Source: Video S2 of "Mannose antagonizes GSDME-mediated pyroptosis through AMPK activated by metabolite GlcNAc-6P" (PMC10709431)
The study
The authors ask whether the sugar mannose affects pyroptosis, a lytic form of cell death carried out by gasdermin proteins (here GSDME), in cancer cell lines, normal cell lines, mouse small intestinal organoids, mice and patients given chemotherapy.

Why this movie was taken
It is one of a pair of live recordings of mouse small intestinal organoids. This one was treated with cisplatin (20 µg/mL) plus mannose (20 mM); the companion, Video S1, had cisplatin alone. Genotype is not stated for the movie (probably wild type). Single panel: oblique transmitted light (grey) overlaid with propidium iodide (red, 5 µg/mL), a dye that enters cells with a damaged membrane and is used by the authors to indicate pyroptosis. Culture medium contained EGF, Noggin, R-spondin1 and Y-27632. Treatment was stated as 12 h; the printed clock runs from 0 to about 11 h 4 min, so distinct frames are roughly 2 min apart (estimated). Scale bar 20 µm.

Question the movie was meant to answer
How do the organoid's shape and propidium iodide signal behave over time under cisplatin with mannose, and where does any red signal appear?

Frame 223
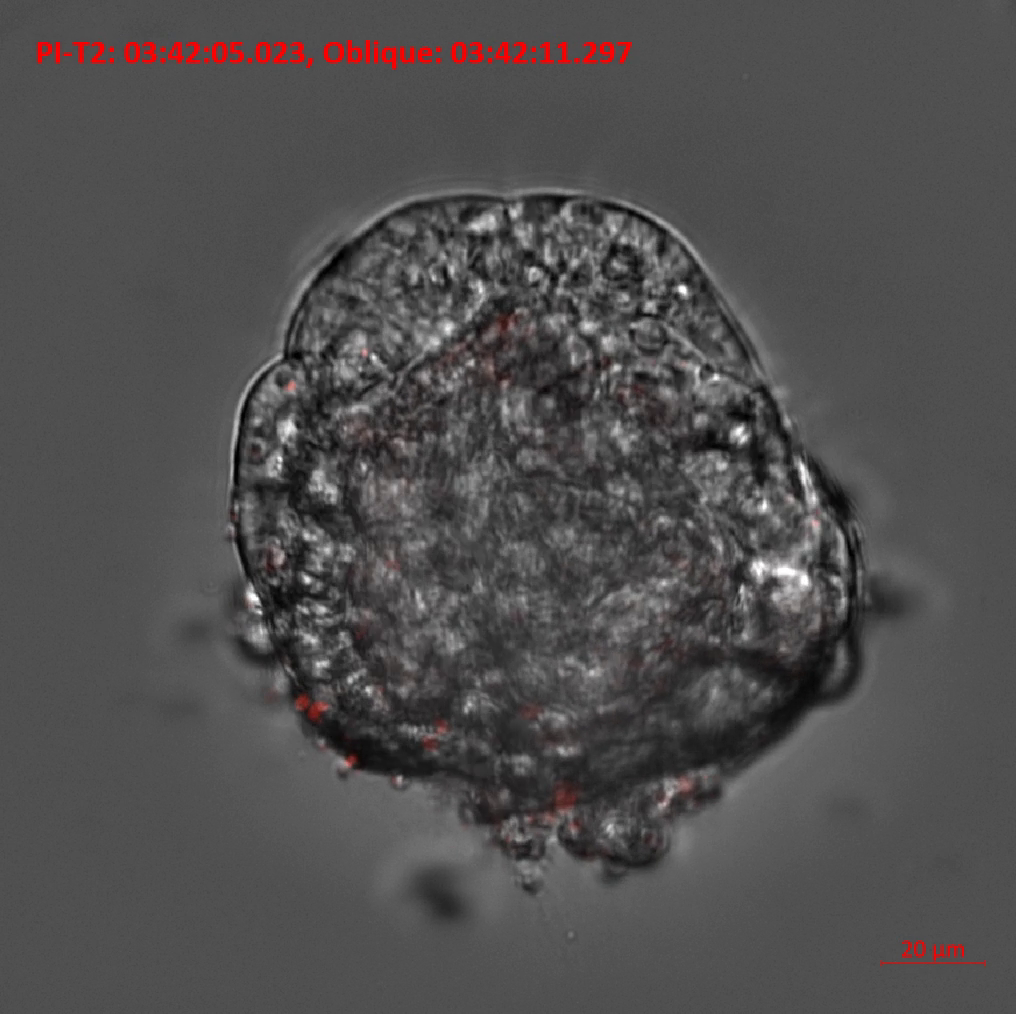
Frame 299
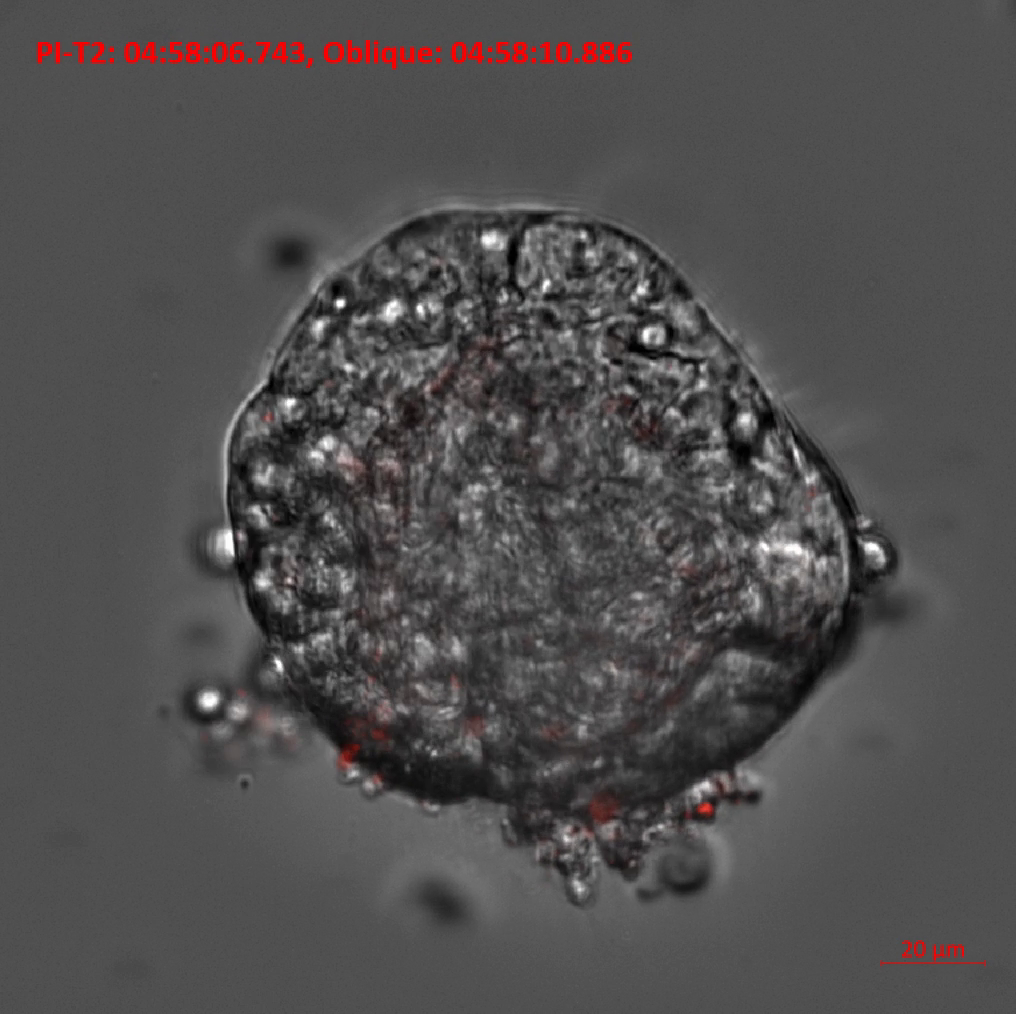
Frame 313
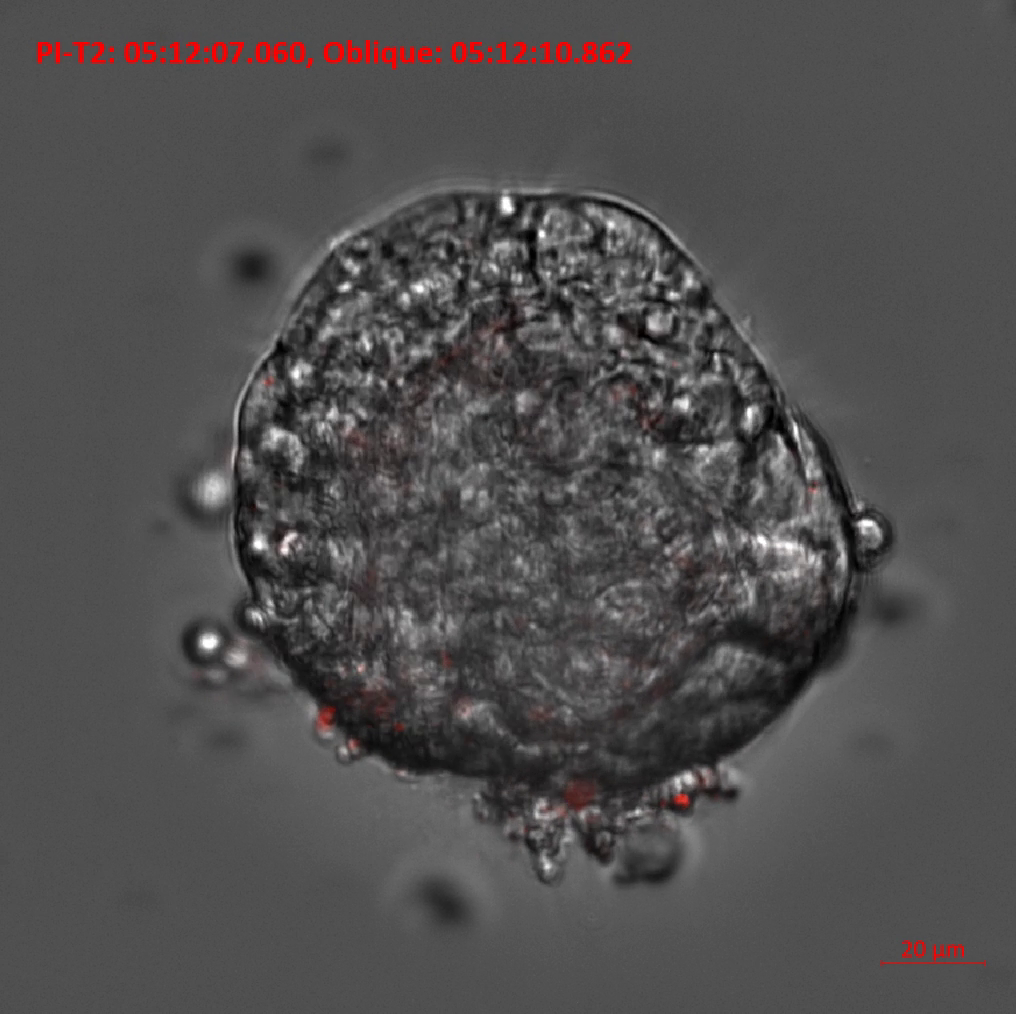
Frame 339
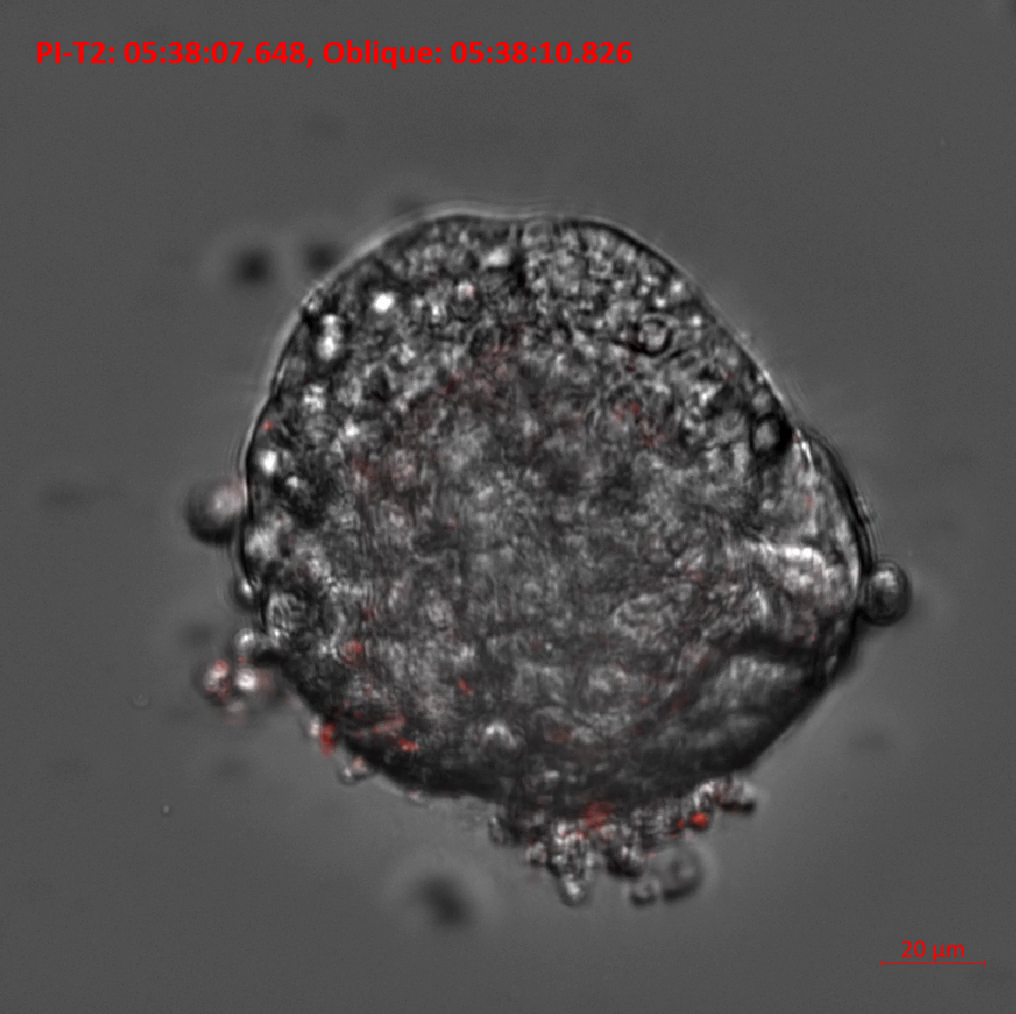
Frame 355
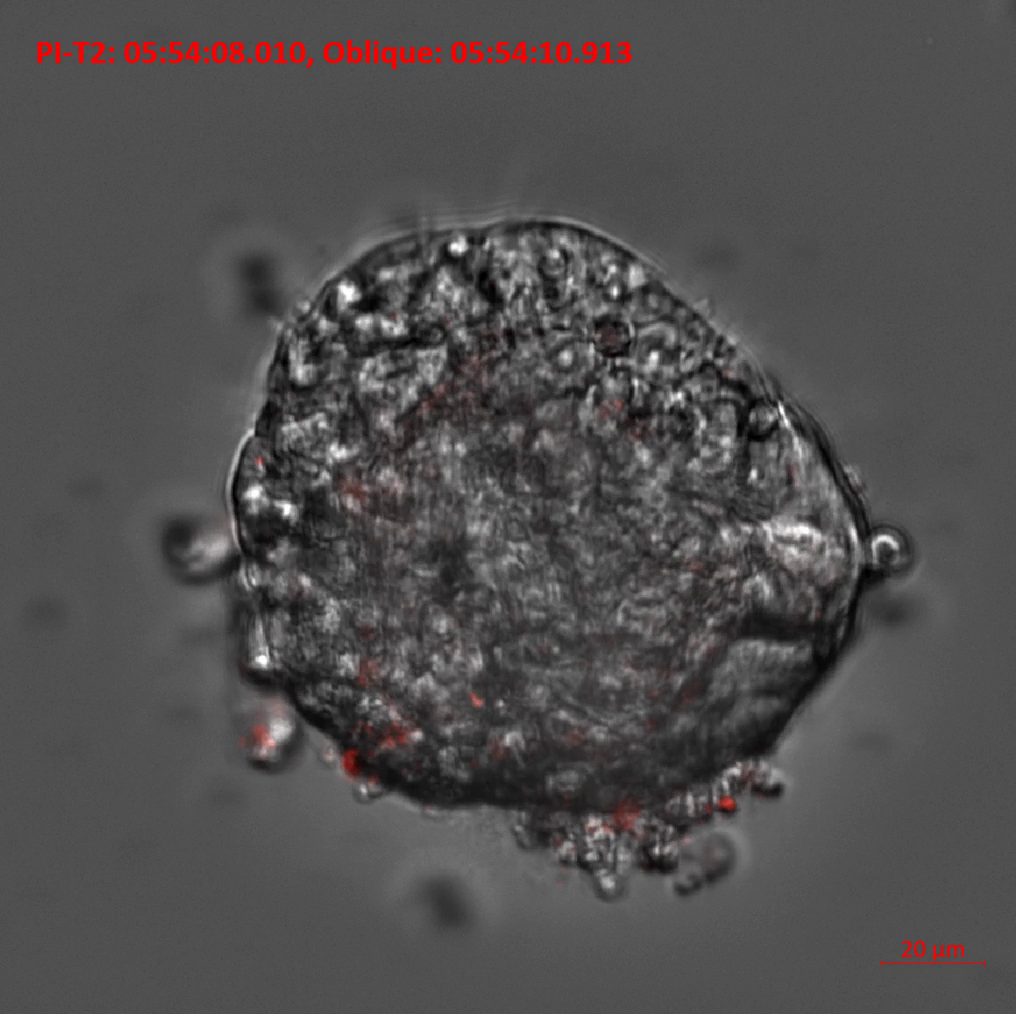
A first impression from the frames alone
Released bodies stay sealed for hours, then become propidium iodide positive within minutes. Three separate bodies seem to share one sequence. The flank sphere is dye-negative from at least 4:44, faint by about 6:02 and clearly stained by 6:10. The lobe sphere is present from about 4:06, excludes dye through 6:32 and has a stained patch by 6:34. A smooth round body in the debris is dye-negative from about 3:08 and gains a spot near 7:12. The sealed periods are therefore roughly 1.5, 2.5 and 4 h. A sealed period followed by abrupt permeabilisation is known for apoptosis without phagocytes (secondary necrosis). Canonical gasdermin lysis would be expected to admit dye closer to the time of ballooning. Inference: mannose may leave the apoptotic programme running and delay rupture, so the lag per body would be a better readout than total dye. Identity across frames and changes of focus are the main weaknesses.

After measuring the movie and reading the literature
One shed body stays sealed, then abruptly leaks
One of three round bodies beside a drug-treated gut organoid kept a membrane dye out for about 2.6 hours and then let it in between two images two minutes apart, which fits ordinary late lysis of a dying cell and does not show that mannose caused the delay.

What could not be tested comes first: there is no annexin, caspase or nuclear marker, no z-stack, no knockout movie, and one organoid per condition. Cause of death and any mannose effect therefore remain untested.

The first reader saw three released bodies that stay dye-free for hours and then stain within minutes. One of the three behaves that way.

The lobe body is clean. A refractile sphere pushes out of the epithelium at about 3:50 and can be followed until 6:32. In that time its mean red never exceeds 0.41. At 6:34 it is 8 and one image later 13, with pixel peaks near 70. In the same two-minute step its bright disc collapses. Epithelial focus hardly changes and a small neighbour stays unstained, so refocusing is unlikely.

The flank body is graded: weak red on its inner side from 5:14, some 30 min after it is first seen outside, and a clear rise from 5:58 to 6:12. An overlapping dark object clouds its identity. The debris body goes against the claim. It is faintly red from 5:38-5:56, and its bright spot at 7:12 comes and goes as it sharpens and blurs. The 4 h lag is wrong.

The simplest reading of the lobe body is a shed dying cell that later undergoes secondary necrosis. This is inference. Such delayed lysis is well known, with GSDME as one driver (PMC5216131; PMC8720079), and cisplatin-driven secondary necrosis in HeLa cells proceeds without GSDME (PMC12697764). A lag alone therefore does not name the executioner.

The suggestion that mannose lengthens the lag is not supported. With cisplatin alone, a body on the top rim reads essentially no red for 3.5 h (frames 201-411), longer than the 2.6 h with mannose. It is out of focus, so dim staining could be missed, and it is lost before any dye entry. A second body there reads zero for about 20 min, then faintly red, then is lost. So 0 of 2 gave a complete lag, and no comparison is possible.

The paper shows endpoint organoid PI (Figs 6h,i, 7d,i, S6f), population curves in cell lines and a few stills (S6b,e). It does not follow single bodies. What remains new is one timed event of a known kind.

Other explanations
1. Focus or rotation reveals dye already present. Lobe body about 10%: epithelial sharpness is steady, the neighbour is unchanged and the grey image changes in the same step. Debris spot about 80%.

2. Mannose lengthens the sealed period. About 5%. The test is a lag distribution with and without mannose; it cannot be run with one organoid each. What can be measured speaks against a need for mannose: with cisplatin alone a body on the top rim reads red mean at most about 0.3 in the sampled frames 201-411 (3.5 h), longer than the 2.6 h with mannose. That body is dark and out of focus throughout, so dim dye could be missed, and it is lost by 417. A second S1 body reads about zero at 445-465, mean up to 6.2 at 485, and is lost after about 507.

3. Residual GSDME-driven lysis of the shed body. About 15%; swelling then abrupt collapse with dye fits this too, and PI cannot distinguish it. Needs Gsdme-knockout movies, which are not available.

4. Identity swap. Lobe body under 5%, flank about 20%, debris before 285 about 30%.

5. Compression or channels out of step. Under 5%: red and grey motion correlate best at lag 0 (0.83 and 0.45 on the two axes) and Video S2 clocks agree within about 11 s.

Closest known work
Nearest: PMC5216131 (opened at passages). Uncleared apoptotic cells progress to secondary necrosis through caspase-3 cleavage of DFNA5/GSDME; imaging every 2 min shows blebbing, then ballooning in wild-type but not knockout macrophages. Same: a dying cell with a delayed lytic phase. Left as new: one shed body beside a cisplatin-plus-mannose organoid, with a 2.6 h dye-free interval timed to 2 min.
PMC8720079 (opened at passages): GSDME shortens the dye-negative apoptotic phase in L929 cells; flow cytometry every 2 h.
PMC12697764 (opened at passages): cisplatin-induced secondary necrosis in HeLa occurs irrespective of GSDME, so a lag does not identify the executioner.
Abstract only: PMC6288192 (GSDME and timing in Jurkat and THP-1); PMC12401683 (NINJ1 on apoptotic bodies); PMC9079111 (PI-stained dead cells in organoid lumens).

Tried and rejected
Interpolated-anchor tracking had header and offset errors; replaced by checks. One registration script failed, rerun as a check. Total red per frame is far higher late in Video S1 (24,700 versus 5,896 pixels over threshold), but mixes cell number, focus and debris and gives no lag. Tracking Video S1 bodies to dye entry was tried for 2 bodies and failed for both because of defocus and organoid collapse.

